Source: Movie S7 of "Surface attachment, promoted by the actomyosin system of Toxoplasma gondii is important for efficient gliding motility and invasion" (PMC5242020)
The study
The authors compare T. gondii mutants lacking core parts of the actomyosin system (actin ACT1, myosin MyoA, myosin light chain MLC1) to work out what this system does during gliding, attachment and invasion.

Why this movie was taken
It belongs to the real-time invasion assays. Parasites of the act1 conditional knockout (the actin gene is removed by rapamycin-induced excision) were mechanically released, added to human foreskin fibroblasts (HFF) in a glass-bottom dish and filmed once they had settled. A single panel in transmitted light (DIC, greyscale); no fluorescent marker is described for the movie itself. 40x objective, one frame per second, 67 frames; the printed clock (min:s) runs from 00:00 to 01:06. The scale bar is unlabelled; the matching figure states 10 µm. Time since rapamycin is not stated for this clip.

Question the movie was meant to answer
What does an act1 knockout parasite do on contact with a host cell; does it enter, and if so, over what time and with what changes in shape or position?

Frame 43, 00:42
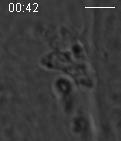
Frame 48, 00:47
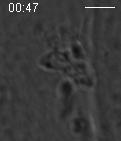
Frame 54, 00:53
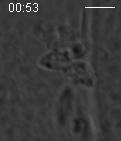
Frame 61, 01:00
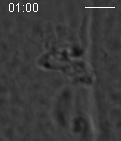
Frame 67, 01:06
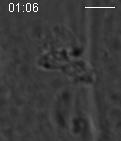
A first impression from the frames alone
Curvature flips a second time as entry ends, possibly a vacuole-closing twist. At 00:47-00:49 the slender part inside bends toward the side away from the host edge. By 00:56-00:58 the whole body is a crescent bowed the opposite way, with no forward travel. The notes read this as elastic recovery of shape, but recovery from squeezing alone need not reverse which flank is convex. A half-turn about the long axis would. In other work, normal tachyzoites twist after the rear passes the junction, which helps pinch off the vacuole. If this is the same twist, an act1-excised parasite still makes it, through residual actin or through release of stored torsion. The contrast is low and the far flank is poorly defined, so tilt or uneven DIC shading could mimic the flip.

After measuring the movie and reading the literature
Invading actin-knockout parasite reshapes as entry ends
In one filmed Toxoplasma parasite with its actin gene removed, one side of the body changed from hollow to bulging as it finished entering a host cell while the other side appeared to stay bulged, so a half-turn of the body is not shown.

What cannot be tested comes first. This is one parasite in a low-resolution DIC clip, with no off-axis marker, focus series or host membrane label, and no actin measurement. Rotation, vacuole closure and dependence on actin are therefore all untested.

What is seen: while the rear is a round bulb outside, the part inside is narrow and bent, its tip pointing image-left (frames 44-49). As the rear clears the entry point (frames 50-55) the body changes shape. Tip heading swings from about -28 to +18 degrees, with noise error of a few degrees and drift of at most 1.5 px. The dark core reverses its bow, which is what the first reader saw.

The outline tells a different story. Of two flanks, one reverses: the left goes from about +2.5 to -5.6 px. The right stays bowed right at every frame (+2.5 to +5.9 px), and mid-body width rises from 8-10 to 14-17 px. The same measure on the gliding crescent shows both flanks bowed together. That control has far better contrast, and the right edge inside the cell could be a vacuole or host border, so this is moderate evidence.

I prefer release and refilling of a squeezed, bent body (0.45). The left side was also convex before entry, with the apex leading in the same direction. But recovery is not complete: the right flank does not regain its pre-entry bow and the body ends wider than the gliding crescent. A partial roll (0.35 for any roll, 0.1 for a half-turn) fits those two facts; focus effects (0.15) may matter too.

Other movies do not repeat it: slow act1 cKO ends as a straight spindle, slow mlc1 cKO swings with its bow on one side, and fast mlc1 cKO defocuses. That is 0 of 2 scorable, with no wild-type movie.

The source paper uses the clip in Fig. 7d for entry time. A later panel there appears left-bowed, which favours the first reader, but it is too small to measure and draws no comment in the text read.

The pattern is known: Bichet et al. (PMC4316648) found two curvature shifts per entry in 174 tracked events, the second at the end with a rotation of variable size. The only thing left as new is that one act1-excised parasite may do likewise. Time since rapamycin is not stated and residual actin is possible. I score it a weak new case of a known kind, with low interest.

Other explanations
1. Roll about the long axis at the end of entry, the known final rotation, possibly a vacuole-closing twist. About 0.35 for some roll, of which about 0.1 for a full half-turn.
FOR: Bichet et al. 2014 describe two curvature-orientation shifts during entry, the second at the end with a rotation of variable size; a part-turned crescent would look broader and more symmetric, as seen; the dark-core bow does reverse.
AGAINST: a half-turn should reverse both flanks and only one of two reverses; 0 of 2 scorable other movies repeat it. Marker and fission: untested.

2. Optical effect: defocus or tilt makes one edge dark. About 0.15 as the main cause; it surely contributes.
FOR: contrast drops strongly on entry; dark core and outline disagree in timing and shape; the width jumps in a single frame.
AGAINST: the tip angle changes smoothly by over 40 degrees in about 12 s and the left edge moves about 8 px, beyond drift.

3. Host-driven pushing or fold movement. About 0.05.
FOR: host-edge region moves up to 1.5 px.
AGAINST: nearby debris moves under 1 px.

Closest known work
Nearest: PMC4316648 (Bichet et al. 2014), opened, the section on curvature and rotation read. Apex tracking of 174 entries found typically two shifts in curvature orientation, the first with the screw-like motion and the second at the end of the trajectory, correlated with a second rotation of variable amplitude, visible with rhoptry reference points. SAME: a second curvature change as entry ends. DIFFERENT: parasites with intact actin (including toxofilin knockouts), markers that show rotation; no act1 knockout in the passages read. LEFT AS NEW: only that one act1-excised parasite may do it, and this is not demonstrated.

PMC6893294 (2019), opened by keyword: act1 cKO stalls during entry and has no junctional actin; no hit for a twist or rotation at closure.

PMC5101828 (2016), opened by keyword: host membrane folds rotate and bend trapped MyoA mutants; a different event.

PMC12549874, opened by keyword: only a cited reference to fission-pore pinching-off.

Pavlou et al. 2018 (twisting and vacuole fission), recalled from memory, was not found by searches and NOT read; a lead only.

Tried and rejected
- First midline trace ran into lower-right debris and gave a false early sign change; replaced by a restricted window with noise bootstrap.
- That trace is unstable at frames 54-58, and its top rows catch stray background in mid-sequence, so the flanks were tracked separately.
- Tracking the bright granule in S10 as an off-axis marker locked onto fixed debris; discarded. Only the visual impression that the bow stays on one side is used.
- S9 leaves focus from about frame 17.
- Against my preferred reading: right flank not returning to its pre-entry bow, final width above the crescent's, dark core fully reversed, and the apparently left-bowed late panel of Fig. 7d.

